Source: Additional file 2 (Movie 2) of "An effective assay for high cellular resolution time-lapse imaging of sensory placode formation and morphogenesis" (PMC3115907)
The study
The authors culture slices of chick embryo head in collagen and film them by widefield fluorescence, to follow cells of the trigeminal ophthalmic placode, a region of surface ectoderm that gives rise to sensory neurons.

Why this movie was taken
It is part of the description of mitosis in living placodal ectoderm, imaged at about stages 13-14. The ectoderm was electroporated in ovo with H2B-RFP (chromatin) and membrane GFP; only H2B-RFP is shown, in grey. Labelled cells may be placodal or non-placodal. No drug or genetic perturbation. Single panel, a projection of a 24 µm z-stack, 20× objective, one image every 3 min for 72 min; no clock or scale bar is visible in the supplied frames. In the first frame, "ecto" is ectoderm, "mes" is the underlying mesenchyme, dashed lines bound the ectoderm and an arrow marks the cell to follow. The apical surface of the ectoderm faces away from the mesenchyme, the basal surface towards it.

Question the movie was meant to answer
What does the chromatin of the marked cell do over time, where does the cell lie in the depth of the ectoderm, and how is any division oriented relative to the apical surface?

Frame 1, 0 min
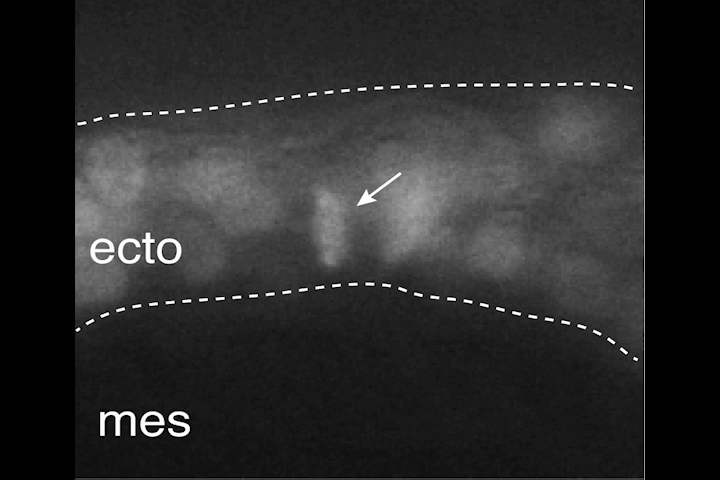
The trigeminal ophthalmic placode is a patch of head ectoderm whose cells proliferate, become committed to a sensory fate and, as known from other work, delaminate to build the trigeminal ganglion; ophthalmic placodal neurons are reported to leave the cell cycle before they delaminate (PMC9953625). H2B-RFP sits in nucleosomes, so it reports chromatin shape and compaction in the electroporated cells, though not whether they are placodal. In pseudostratified epithelia nuclei usually move to the apical surface to divide (PMC7342018), and a spindle lying parallel to that surface tends to keep both daughters in the layer. The movie tests where this cell divides and along which axis.

At the start, labelled nuclei lie at several depths in the ectoderm, consistent with pseudostratified or multilayered packing. Most are broad, rounded and diffuse, as expected of interphase, although widefield blur hides detail. The underlying mesenchyme shows no distinct labelled nuclei, so no labelled cell is seen to have left the ectoderm here.

The marked cell differs: its chromatin forms a narrow, sharp-edged bar, upright along the apicobasal axis and centred about 60% of the way from the apical to the basal border. This is probably a metaphase plate seen edge-on, which would put the spindle parallel to the surface, but unusually far from it. A thin interphase nucleus remains possible; separation of the chromatin would settle it.

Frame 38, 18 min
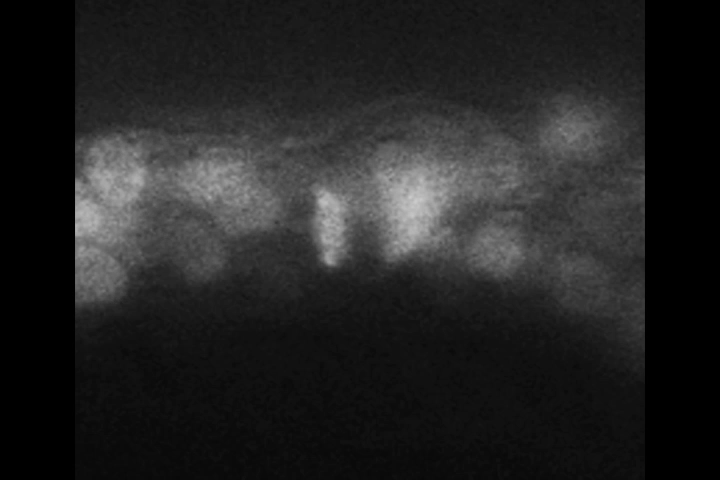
The marked cell has not advanced, because no new moment has been shown: this view carries the same image grain as the opening one, whereas later images of the tissue share none. The chromatin is therefore the same compact, upright bar, and its sharper edges and the brighter nuclei all round are a display change, not chromatin condensing or new H2B-RFP.

The stillness says nothing about the cell. It gives no evidence for a cell holding at metaphase under the spindle checkpoint, nor for neighbouring nuclei that fail to move. The useful gain is contrast: beside the broad, rounded interphase nuclei, the bar's straight, sharp outline fits a metaphase plate better than a thin interphase nucleus, without proving it. Time in this cell's division should be counted from here, at about 3 min for each new image.

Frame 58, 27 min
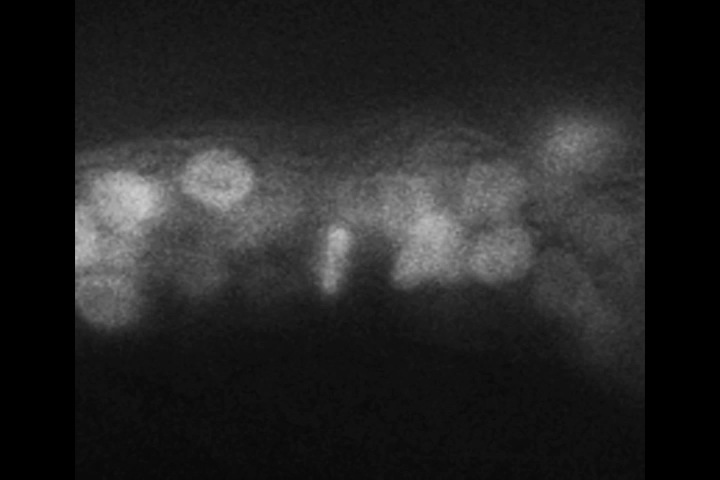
The marked cell is turning its metaphase plate, and presumably its spindle, without yet dividing. Across four new images, 12 min at one per 3 min, the H2B-RFP bar swings from upright to about 27° from the ectoderm's plane, next leans the opposite way just past upright, then lies near 50°, and is now nearly upright. It stays one compact plate, so anaphase has not begun. Turns of about 60° or more between images make a thin interphase nucleus very unlikely. Neighbouring nuclei do not turn with it, so this is not the slice rotating. Because a plate looks the same after half a turn, sparse sampling cannot distinguish rocking from continued rotation.

Spindles also turn during mitosis in human neural progenitors (PMC12179144), and in fly wing-disc epithelium metaphase angles vary so widely that they do not reliably predict the division (PMC4958339). Probably cortical dynein is pulling on astral microtubules, with the axis not yet fixed; neither is labelled here. The present plate would put the spindle nearly parallel to the surface, but that may not last.

The plate also moves basally, by over a third of its own length. Neighbouring nuclei move much less and not all in the same direction, so tissue drift explains only part of it. A plate sinking away from the apical surface is the opposite of the usual approach to it before division.

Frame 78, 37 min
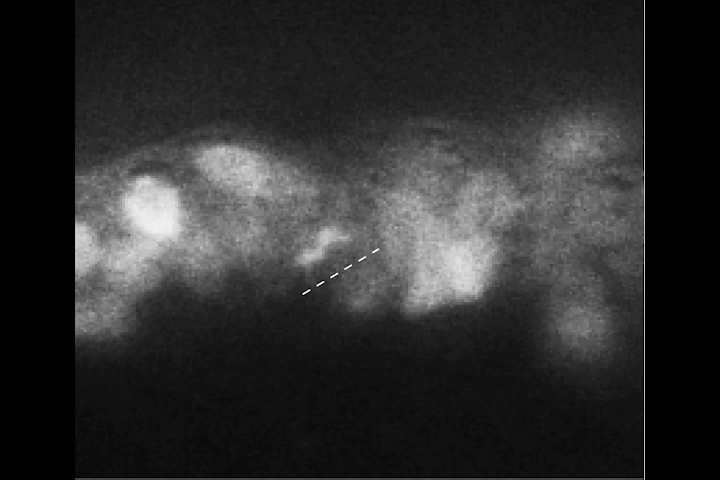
The marked cell has probably entered anaphase after a final reorientation of its plate. The upright H2B-RFP bar first fades to a small bright spot with haze above it, probably because the plate tips out of the side-on view. It then reappears as a compact oblique bar, about 30° from the ectoderm's plane and roughly three-quarters of the way down the layer. One image later, 3 min on, a thinner, slightly wavy bar with little over half the plate's area lies apical to that position, while neighbouring nuclei barely shift. The added dashed line falls where the plate just was and at the same angle, so it probably marks the division plane.

Cohesin cleavage would free sister chromatids for the spindle to pull apart. The thin bar is probably the apical set. A faint patch appears in the same image basal to the line, where it was dark before, and about as far from the line as the bar is. That is where a sister set should be, but the patch is broad, dim and about three times the bar's area, so an out-of-focus sister or a neighbouring nucleus coming into view would both fit.

The near-parallel spindle of the upright plate did not last: the axis at division is oblique, about 60° from the surface and so nearer apicobasal. Division starts basally, not at the apical surface. Daughter fates cannot be inferred.

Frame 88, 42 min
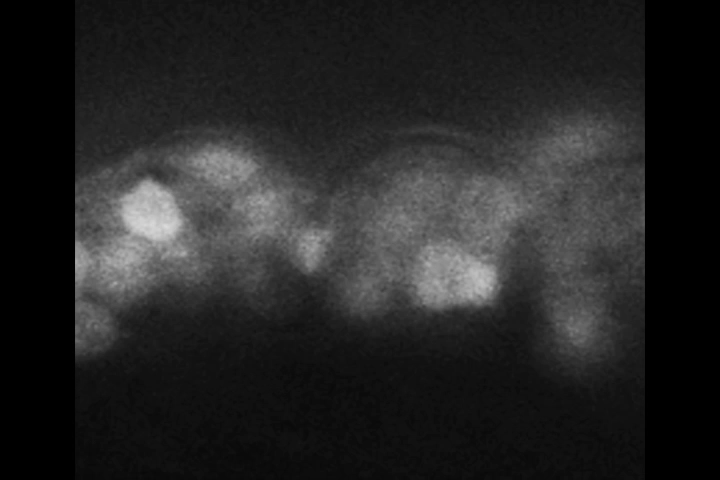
The marked cell is probably leaving mitosis, with the visible daughter in telophase and rebuilding an interphase nucleus. Over the next two images, about 6 min, its wavy H2B-RFP bar broadens into a soft-edged triangle, then a small, paler wedge, and no compact plate re-forms. This supports the anaphase reading, although a chromatin plate tipping toward face-on would also look wider. Some of the dimming is shared by neighbours, so shape and edges are the better evidence.

As Cdk1 activity falls, chromatin normally decondenses inside a re-forming nuclear envelope; neither Cdk1 nor the envelope is labelled here. The daughter lies just basal to mid-depth, where the apical chromatin set arrived, and makes no clear further move apically.

The presumed basal sister persists across the division plane, so it was not a flicker, and its place and time of appearance fit a sister. Its form does not: it was broad and diffuse from the first image and has hardly changed in area, whereas sisters usually start as matching bars and expand in step. It may be out of focus, or a neighbour that came into view as the cell divided, so the oblique division axis still rests mainly on the plate's orientation.

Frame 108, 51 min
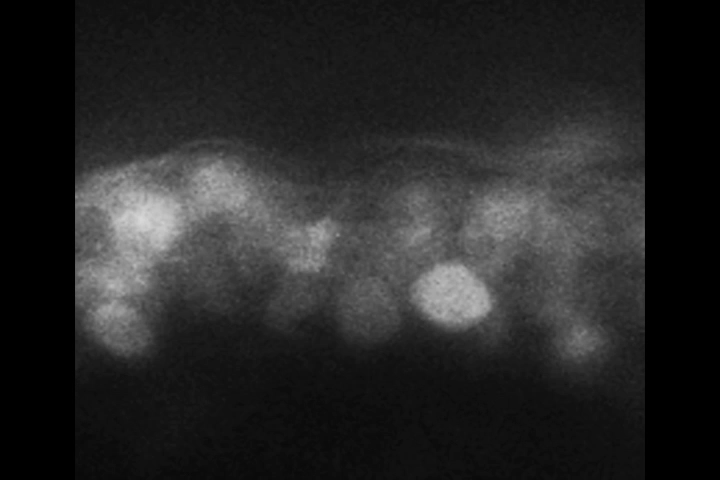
The visible daughter continues to leave mitosis: over four images, about 12 min, its H2B-RFP wedge grows into a larger, soft-edged, irregular patch, and no compact plate re-forms. Decondensing chromatin and nuclear import into a re-formed envelope would probably produce this expansion, although its uneven outline could include an overlapping nucleus.

The daughter shows little net movement, so there is no clear return to the apical surface, and with the basal border now lying deeper it sits at about mid-depth. The candidate sister, the patch across the division plane, can be followed image by image; it enlarges and sharpens into a pale, rounded nucleus at the basal border. Growth after division would fit an oblique, partly apicobasal division, but the nucleus is about twice the daughter's area, which two sisters should not be, and several basal nuclei come into view at the same time while a bright apical neighbour blurs. A change of focus or tissue tilt may have revealed an unrelated cell, so kinship is unproven. A second, smaller dim nucleus directly basal to the daughter appears late and is a weaker candidate.

The bright neighbour that seemed two-lobed resolves into a single smooth oval, more likely overlapping nuclei separating or losing focus than a division. No labelled cell clearly leaves the ectoderm.

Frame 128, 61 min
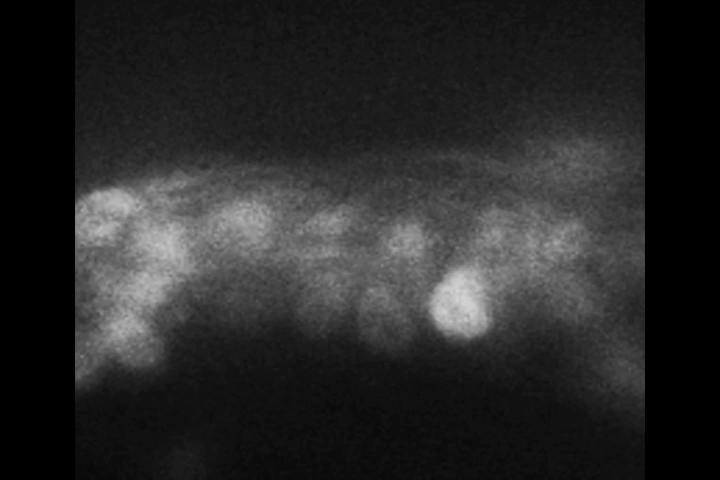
The visible daughter is most likely settling into early interphase: its H2B-RFP patch stays broad, becomes smoother and dimmer, and no plate re-forms. Its centre drifts slightly apically, by under a fifth of the earlier plate's length, while neighbouring nuclei, apical ones included, mostly sink basally. The drift builds up gradually over the first three images, which would suit an early apical movement of the nucleus. However, the dip in the apical surface above it fills in at the same time, so the daughter comes little or no nearer to that surface, and local reshaping of the tissue could carry it. In the final image the patch splits into a rounded part and a fainter band beneath as several other nuclei sharpen at once, so a change of focus may be revealing overlapping nuclei, and the daughter's identity is now insecure.

The possible basal sister remains a dim nucleus at the basal border, without resolving the question of kinship.

The bright basal neighbour turns from a broad, slanted oval to a narrower, upright one. It keeps a smooth outline and a small dark spot, probably a nucleolus, so an interphase nucleus rotating or being squeezed fits better than mitosis. The apical surface flattens where it had bulged, suggesting that the tissue is still reshaping or tilting.

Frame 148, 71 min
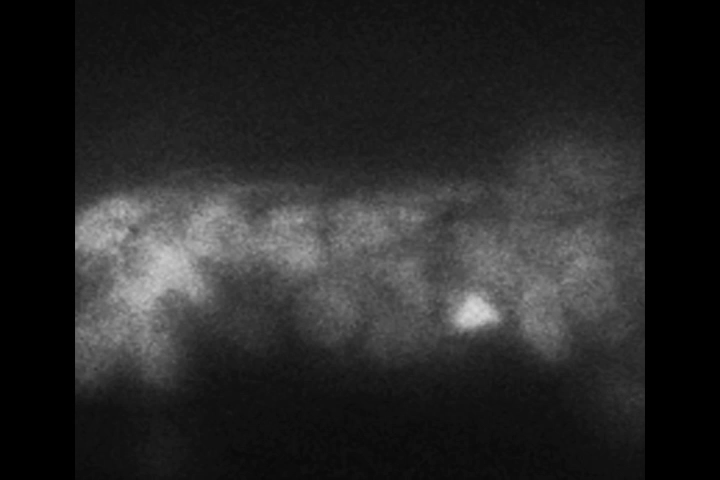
A second cell near the basal border may be entering mitosis. Its large nucleus becomes angular, then lobed with darker spots, and in one 3-min step its H2B-RFP is replaced by a small, bright, sharp-edged wedge. A slow change of shape followed by abrupt compaction would fit late G2 or prophase, then nuclear envelope breakdown and chromosomes gathering in prometaphase. On that reading the earlier changes of shape would lead toward division, rather than being an interphase nucleus merely rotated or squeezed, and this would be a second basal mitosis.

However, compaction alone does not account for the wedge. It covers a little over a quarter of the nucleus's former area but is only about a tenth brighter, so it holds roughly 30% of the earlier signal, whereas condensing chromatin should keep its histones. Part of the chromatin may be out of focus, or the nucleus may have moved away and left another object in view. Apoptotic condensation also remains possible, although no fragments are visible. A bar or separating sister sets would favour mitosis.

The original daughter can no longer be traced: nuclei around it blur and others appear, so its apical movement remains unproven. A rounded nucleus beside it seems to shift basally as it dims, but focus or tissue tilt could explain this.

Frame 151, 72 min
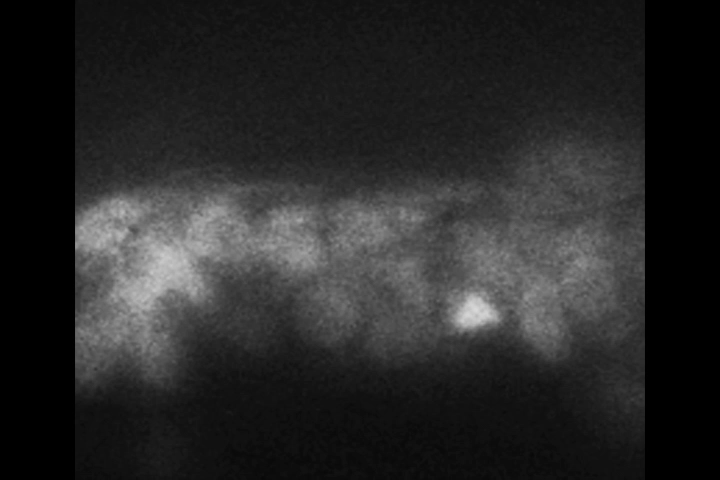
The system shows nothing new: this is the same moment held on screen, so the condensed H2B-RFP wedge near the basal border and all surrounding nuclei necessarily keep their outlines. It cannot show that the cell is pausing. The wedge forms neither a bar nor two separating sets, so prometaphase remains possible but unconfirmed, with apoptotic condensation or a change of focus as alternatives.

Overall, the marked cell's plate turned repeatedly, sank toward the basal border and then probably divided obliquely, leaving a visible daughter that decondensed near mid-depth. Mitosis in this ectoderm therefore need not occur at the apical surface, unlike the usual pattern in pseudostratified epithelia. The division axis rests mainly on the last plate's orientation and on the thin bar that moved off it. A patch appeared at the expected place for the basal sister, but was too broad to identify securely. Whether either daughter was placodal, or later left the ectoderm as a neuron, remains unknown.

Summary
Ectodermal cells in this region proliferate while their nuclei occupy several depths, and H2B-RFP shows each labelled cell's mitotic progress through chromatin shape. Times below are the labels; the view up to 18 min is one held image, and each image after it stands for about 3 min. At 0 min the marked cell carried a compact, upright chromatin bar in the basal half of the layer. By 27 min, 12 real minutes later, the plate had tilted one way, then the other, and stood nearly upright again, probably because cortical forces were turning the spindle; it had also sunk basally more than its neighbours. It then became oblique near the basal border. The chromatin thus stayed one condensed mass for at least about 21 min of imaging. By 37 min a thinner bar with little over half the plate's area lay apical to that position, which suggests anaphase. By 42 min the chromatin was a pale wedge, and by 51 min a broad, soft patch, as expected of telophase and nuclear re-formation. The daughter became untraceable between 61 and 71 min. By 71 min a second basal nucleus had been replaced by a small bright wedge, possibly prometaphase. No labelled cell clearly left the ectoderm.

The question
The movie answers this partly. The marked cell's chromatin stayed condensed as a plate, reoriented, probably separated and then decondensed (0, 27, 37, 42 and 51 min). The plate's centre went from about 60% to about 75% of the way down the layer, so the probable division began basally, without the plate first reaching the apical surface; the visible daughter ended near mid-depth. Orientation is less secure. The upright plate at 27 min predicts a spindle parallel to the surface, but the last plate before 37 min was about 30° from the ectoderm's plane, predicting an oblique axis nearer apicobasal, and the thin bar moved off it roughly along that axis. A patch appeared at an equal distance on the basal side at the same moment, but it was too broad and too large to be a clear matching sister, so neither the division nor its final axis is proven. Placodal identity is unknown.

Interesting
1. The metaphase plate turned repeatedly, by about 60° or more between some images, before the probable anaphase, while moving basally. The spindle may be searching for an orientation cue, or may lack a stable one away from the apical surface. I am fairly sure of the turning, but not of its cause. Faster confocal imaging with labelled microtubules, and then disruption of LGN or dynein, would test this.

2. A second nucleus near the basal border gave way to a small bright wedge between 61 and 71 min. Basal mitosis may recur here, but the wedge held only about 30% of the nucleus's signal, which condensation alone does not explain; apoptosis or a focus change could also account for it, so my confidence is low. Longer filming with a caspase reporter, and phospho-histone H3 counts by depth, would decide.

3. The ectoderm's outline changed: its apical side looked bulged with a dip above the daughter at 42 min, and flatter by 61 min, while much of the layer drifted basally. Neighbouring cells might be rounding or contracting, but tissue tilt is as likely, so confidence is low. The membrane-GFP channel, with myosin inhibition in volumetric imaging, would separate these.

